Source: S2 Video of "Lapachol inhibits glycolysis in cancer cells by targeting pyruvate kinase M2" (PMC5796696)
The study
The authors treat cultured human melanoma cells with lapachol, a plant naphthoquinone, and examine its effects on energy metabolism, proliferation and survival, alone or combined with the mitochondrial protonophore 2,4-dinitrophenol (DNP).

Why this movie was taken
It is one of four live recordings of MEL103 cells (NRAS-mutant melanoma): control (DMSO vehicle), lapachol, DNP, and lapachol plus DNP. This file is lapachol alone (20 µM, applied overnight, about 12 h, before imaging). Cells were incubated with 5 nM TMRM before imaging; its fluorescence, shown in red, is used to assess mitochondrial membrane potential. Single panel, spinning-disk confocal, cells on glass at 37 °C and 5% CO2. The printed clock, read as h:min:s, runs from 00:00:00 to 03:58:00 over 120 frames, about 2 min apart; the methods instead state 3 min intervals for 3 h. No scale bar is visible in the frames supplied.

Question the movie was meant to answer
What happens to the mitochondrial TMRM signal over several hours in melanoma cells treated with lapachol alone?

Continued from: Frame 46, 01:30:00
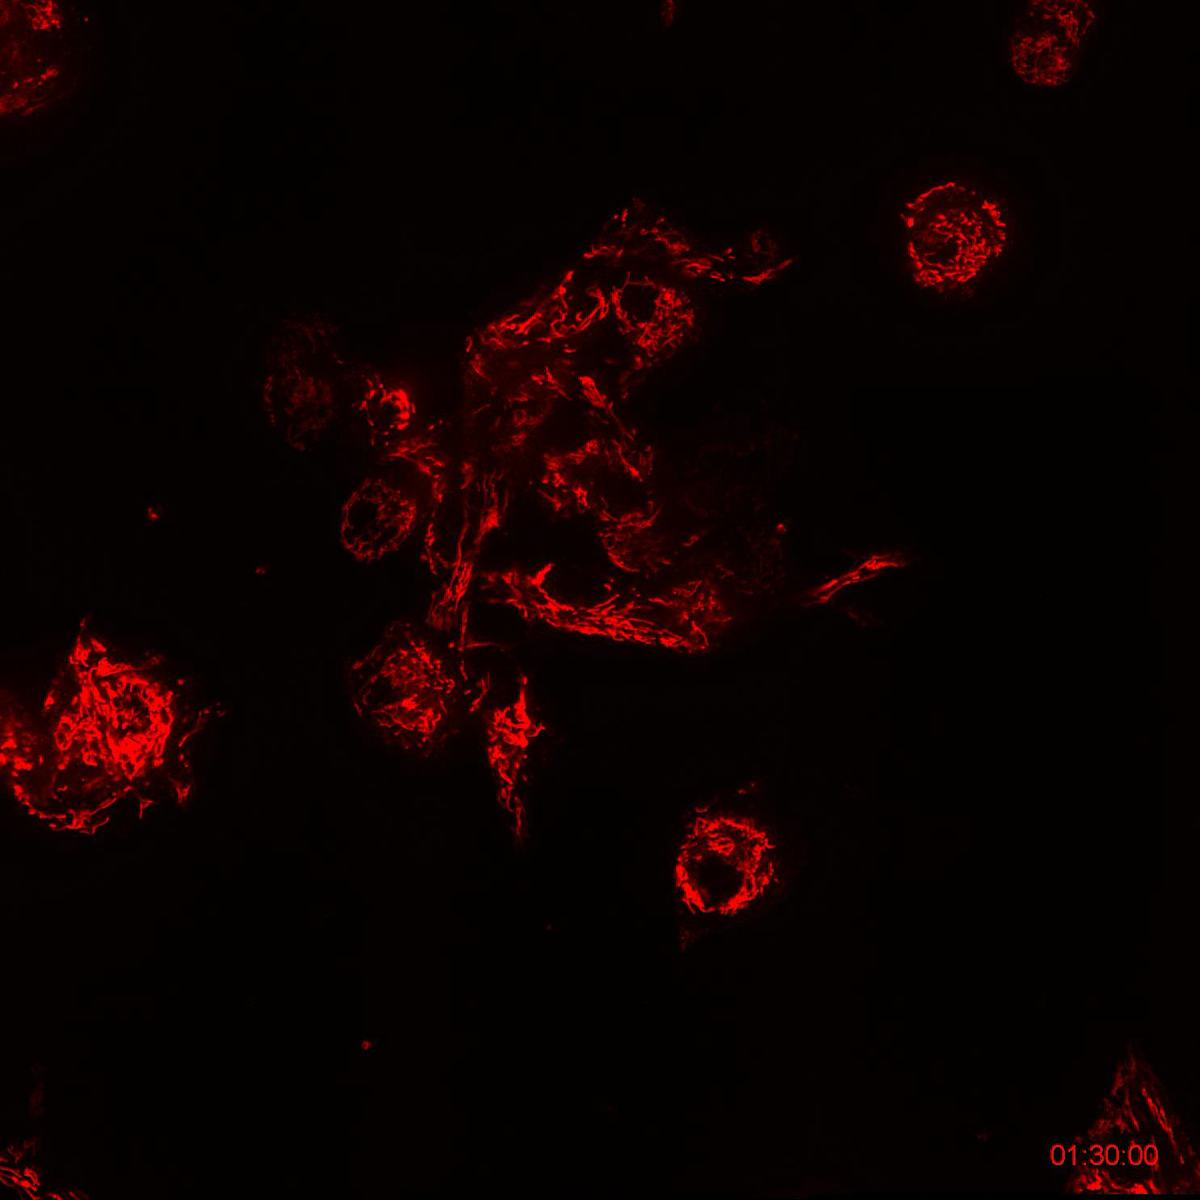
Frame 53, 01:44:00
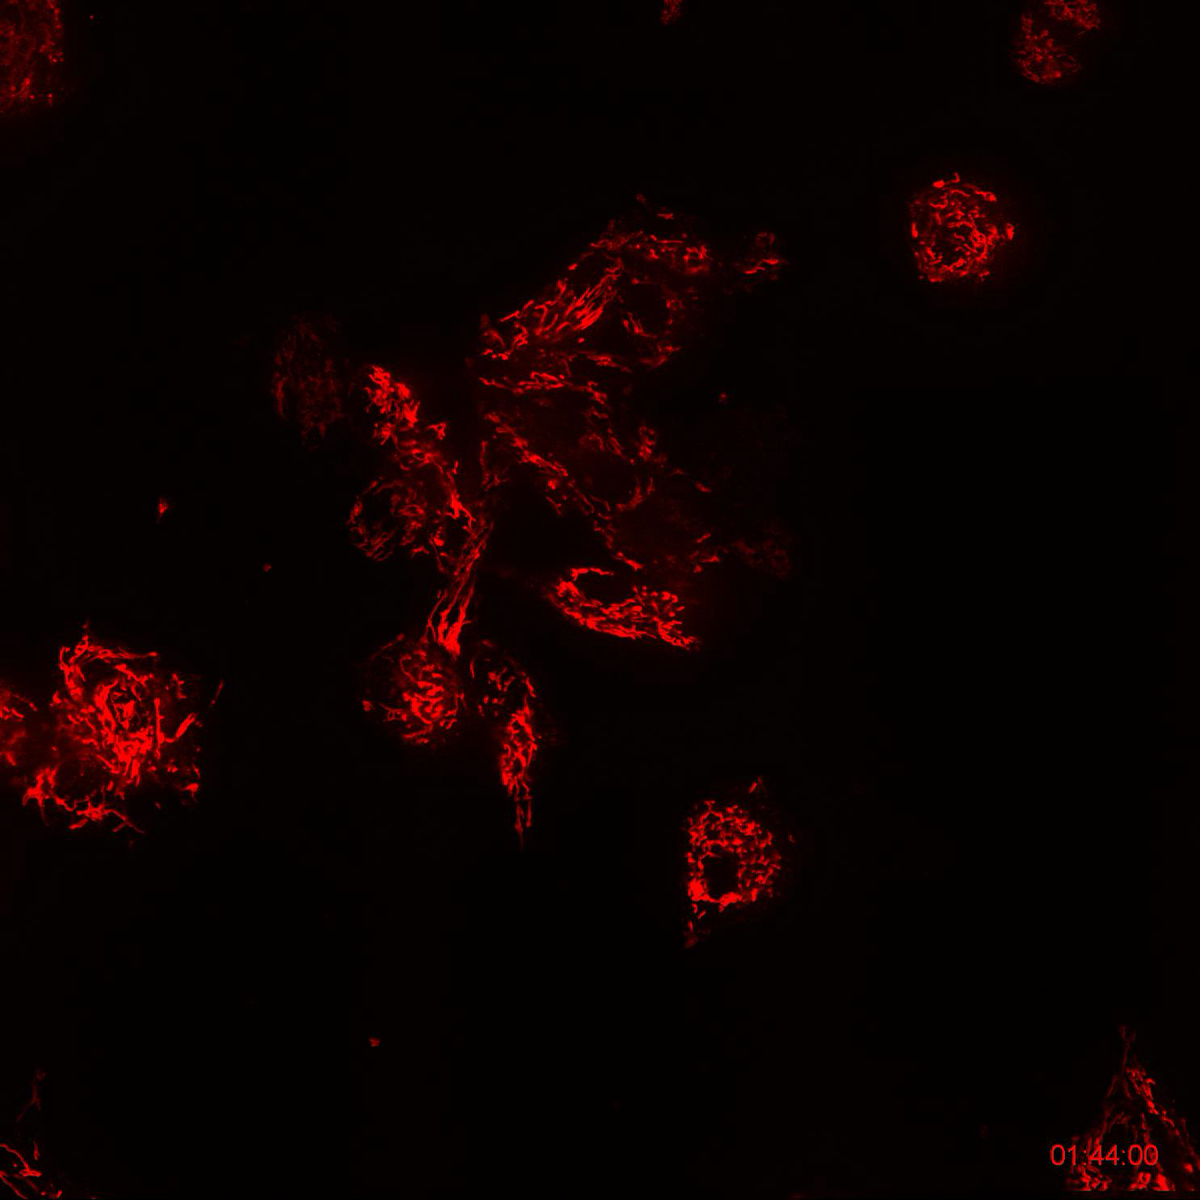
The MEL103 cells keep their mitochondrial potential while a process at the lower edge of the cluster is lost. At 94 to 96 minutes a thin neck links the long lower cell's far tip to a hazy, granular mass of mitochondria at that cell's end; only fragments of the tip remain at 98 minutes, neck and tip are gone by 100, and the mass itself then fades. Actomyosin contraction after loss of adhesion could pull a process in this fast. The haze suggests that its owner was rounding up out of the section, so the process may have belonged to an overlapping cell rather than to the lower cell. The lower cell draws in its opposite end, leaving a compact crescent of bright mitochondria around a nucleus; sustained TMRM there argues against cell-wide depolarisation.

The lobe beside the faint cell elongates as its mitochondria merge with the bridge, favouring a protrusion or stretched cell. Inner cells reveal long filaments around a broad nuclear outline, then partly lose it, so height still affects their brightness.

The isolated cell's ring loosens and polarised mitochondria return to its corner extension. The faint cell shows no clear further decline.

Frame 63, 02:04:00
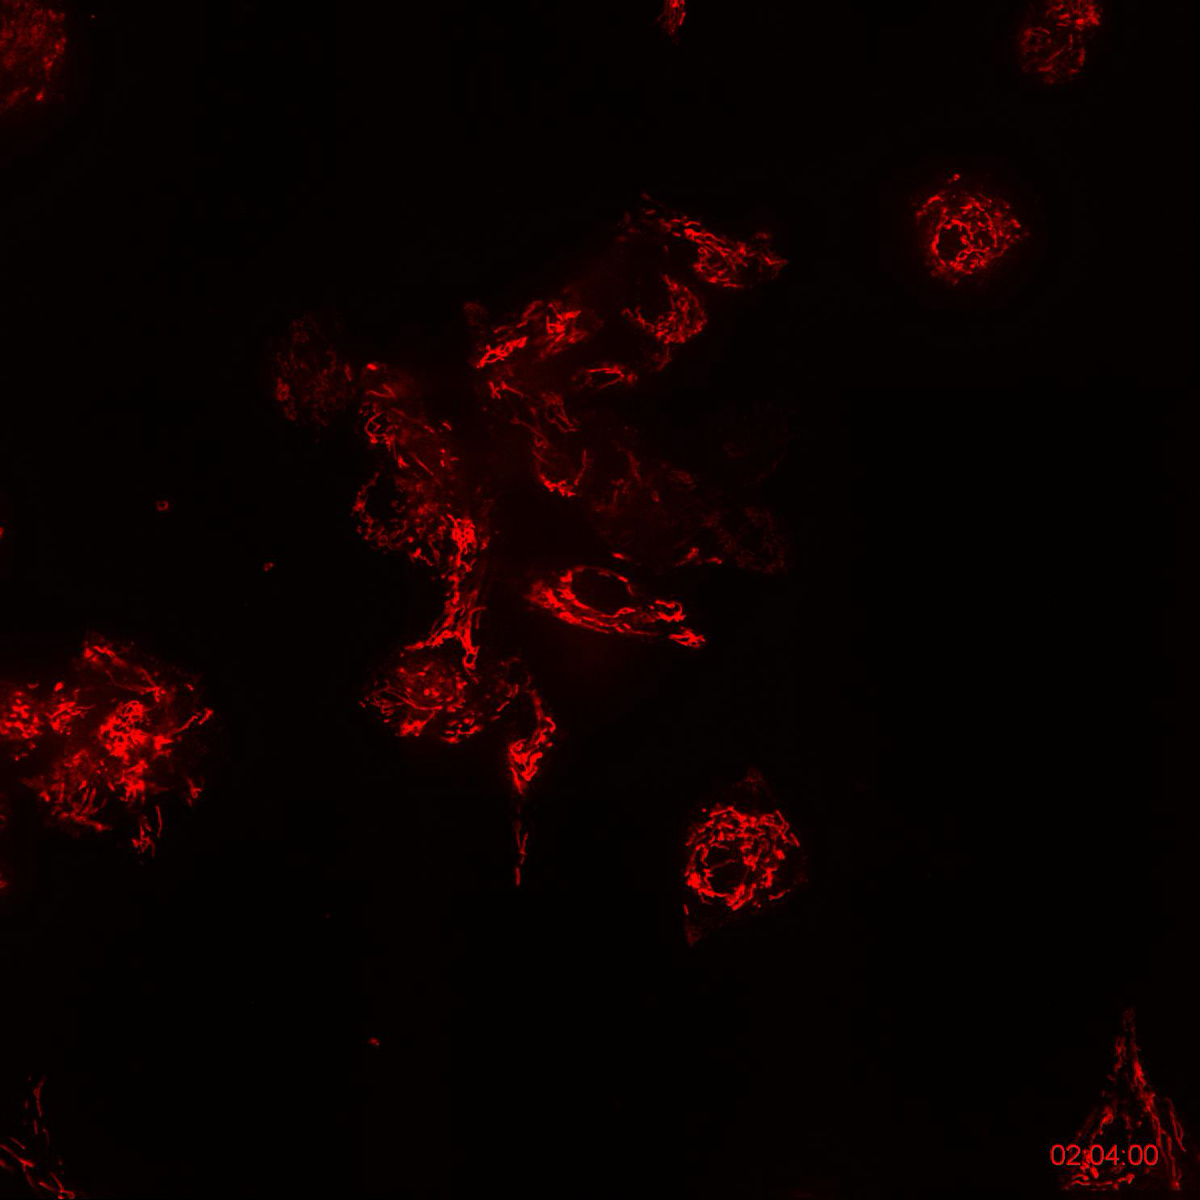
The MEL103 cells still hold their mitochondrial potential at just over two hours, while redistributing mitochondria within stretched cells. In the lobe beside the faint cell, the packed mitochondria thin from about 114 minutes into sparse filaments, as a dense knot forms where the bridge meets the parallel strands, close beside the small rounded neighbour. Transport or cell contraction could shift them there, though part of the lobe may have left the section; the bright knot argues against cell-wide depolarisation.

The upper cluster network separates into three bright groups with dim gaps. Filaments persist within each group, so this is more likely separate cells or a changing section than mitochondrial fission. The tail cell compacts its body while drawing out a longer, thin process containing a strand of polarised mitochondria.

The lower cell keeps its mitochondria around a clear nucleus and the lost tip does not return, which fits a retracted process, whether its own or an overlapping cell's. The far-left group looks clumpier and hazier, possibly from rounding or focus. The faint cell stays weakly polarised.

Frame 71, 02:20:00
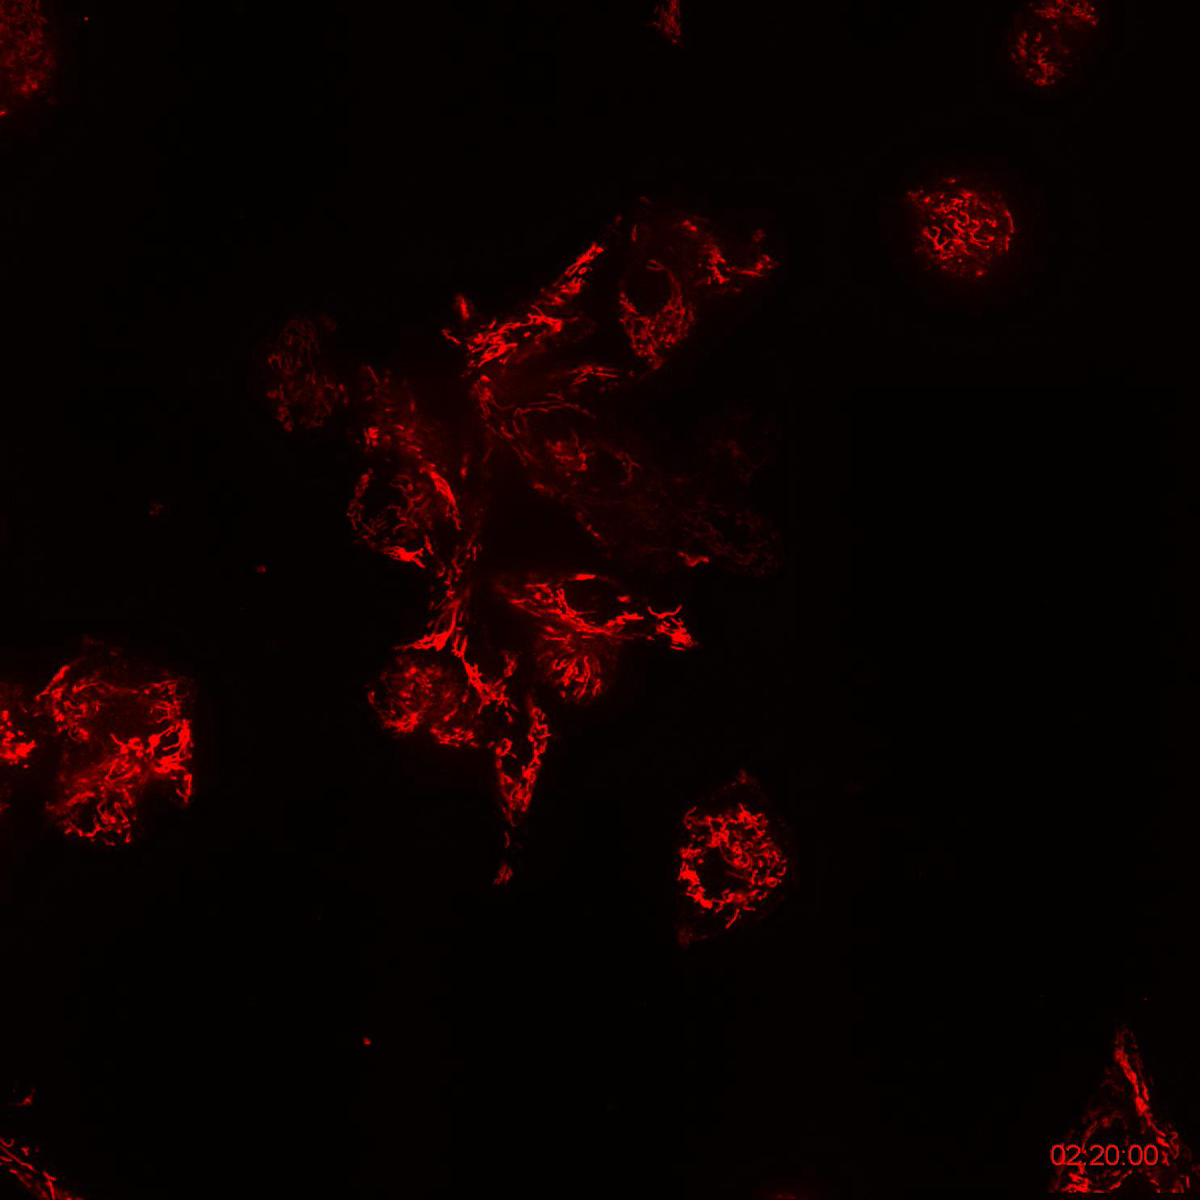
The MEL103 cells keep their mitochondrial potential while filaments spread out of dense knots, with no general dimming. Along the cluster's left margin, the knot thins by about 130 minutes into long parallel strands, which then reach toward the tail cell. Beside it, the small rounded neighbour has kept a ring of mitochondria around a dark nucleus, and its polarised filaments now spread out toward the cluster and along its lower edge, so it appears to be flattening against the cells it touches. The knot was therefore probably crowded mitochondria at a contact between stretched cells, later spread by transport or cell movement.

Beneath the lower cell, a new patch appears around 132 minutes and becomes a fan of polarised filaments by 138. It could be a protrusion filling with mitochondria, or a neighbour rising into the section.

The tail cell opens a clear nuclear space, supporting its identity as a separate cell, while its process keeps only sparse mitochondria and a small cluster at the tip. The far-left group resolves into filaments along its edge, so its earlier clumping was probably partly focus or overlap, not lasting fragmentation. The faint cell remains weakly polarised.

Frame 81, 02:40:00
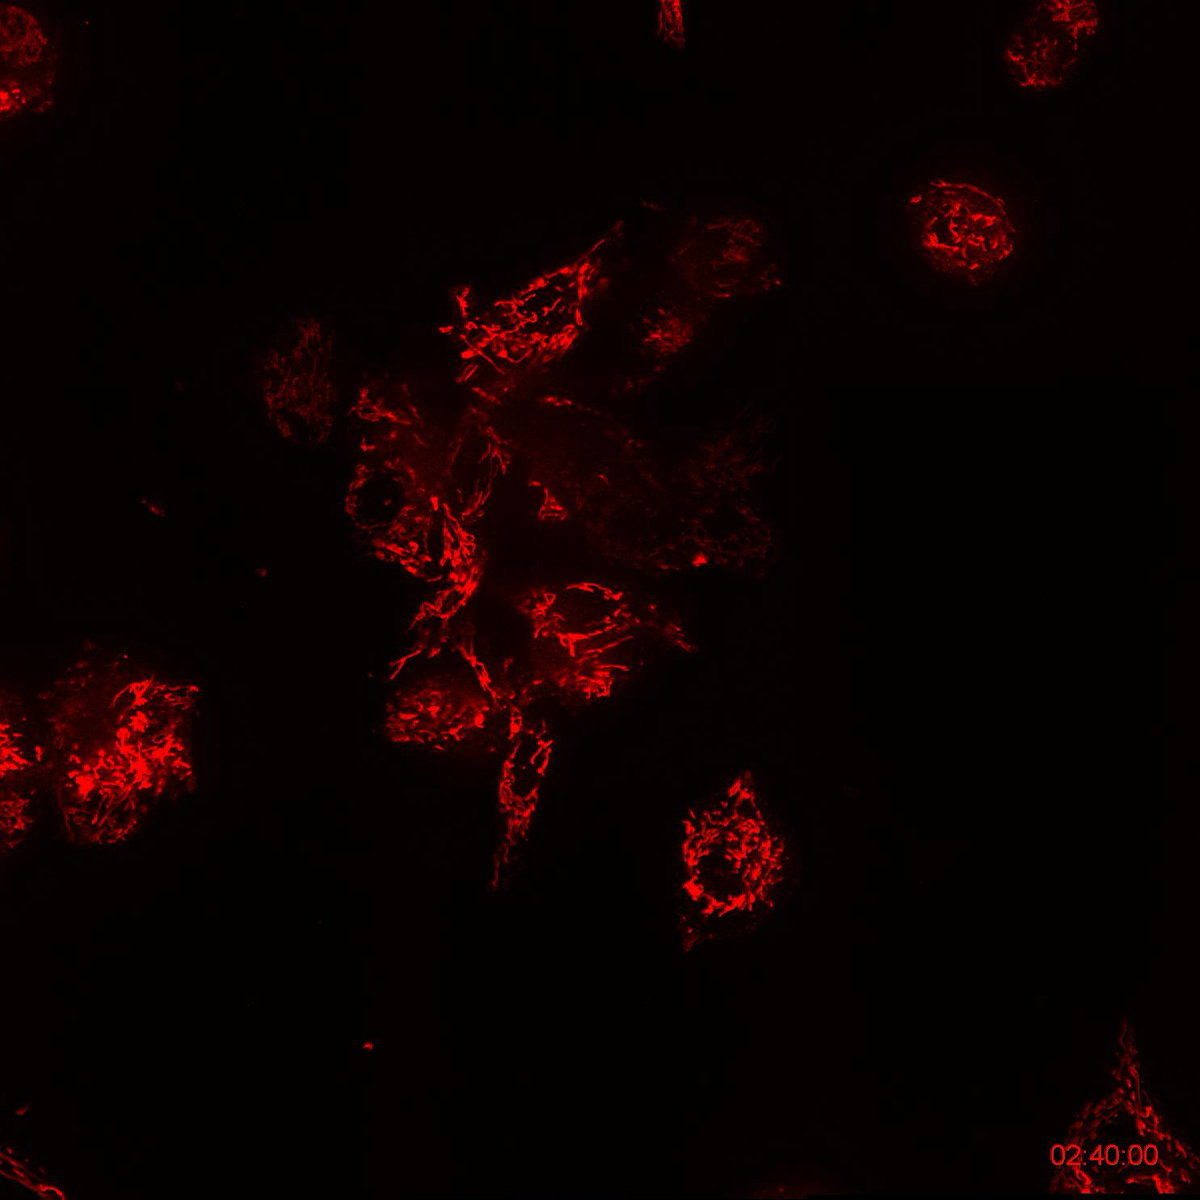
The MEL103 cells keep their mitochondrial potential while shifting mitochondria between stretched regions and cell bodies. Along the cluster's left margin, the long strands condense by about 150 minutes into a bright knot beside the ringed nucleus. By 160 minutes they spread into a broader network there, leaving a sparser, forked link to the cell below. Transport or contraction of a stretched cell could do this; TMRM stays within filaments throughout.

The upper cluster cell's narrow band opens into a network around a dark, probably nuclear, region, while the ringed cell beneath its lobe shrinks to a small patch. The patch stays bright, so loss of the section is likelier than depolarisation.

The isolated cell below the cluster sends filaments back into its pointed corner from about 154 minutes, again showing that mitochondria leave and re-enter such an extension reversibly. The tail cell's process regains a nearly continuous strand. Inner cells remain dim, and the faint cell remains weakly polarised without further clear decline.

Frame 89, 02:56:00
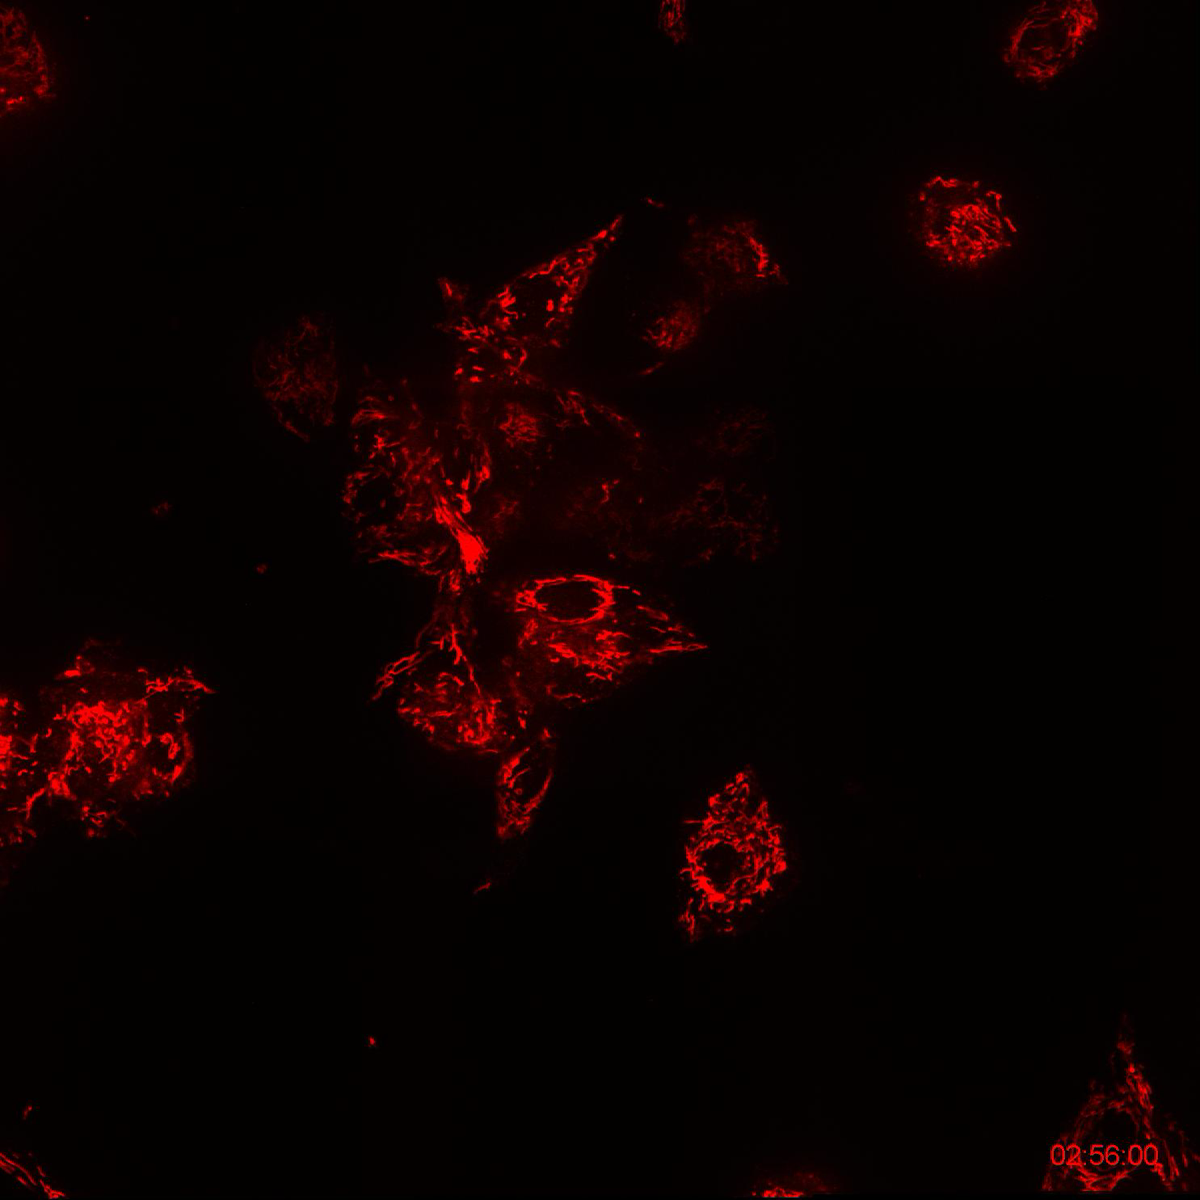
The MEL103 cells keep their mitochondrial potential while the left-margin network condenses again. Its mitochondria align into a tight parallel bundle by about 166 minutes, then pack into a bright knot at the bundle's lower end by 174, as the forked link to the cell below thins. This is the third such knot near this site, so reversible crowding where stretched cells meet, through transport or contraction, fits better than a local rise in potential.

The lower cell forms a sharp perinuclear ring, and polarised strands converge in a pointed extension on the side where the tip was lost. The fan that surfaced beneath it has merged into the same outline, so either this cell has spread and re-extended, or two overlapping cells now lie in one plane.

The tail cell's process thins after about 170 minutes, leaving one detached-looking mitochondrial fragment beyond a still-bright body. Retraction or focus could explain this. The upper cluster cell's filaments become shorter rods; fission is possible, but a similar change reversed earlier. The faint cell remains weakly polarised.

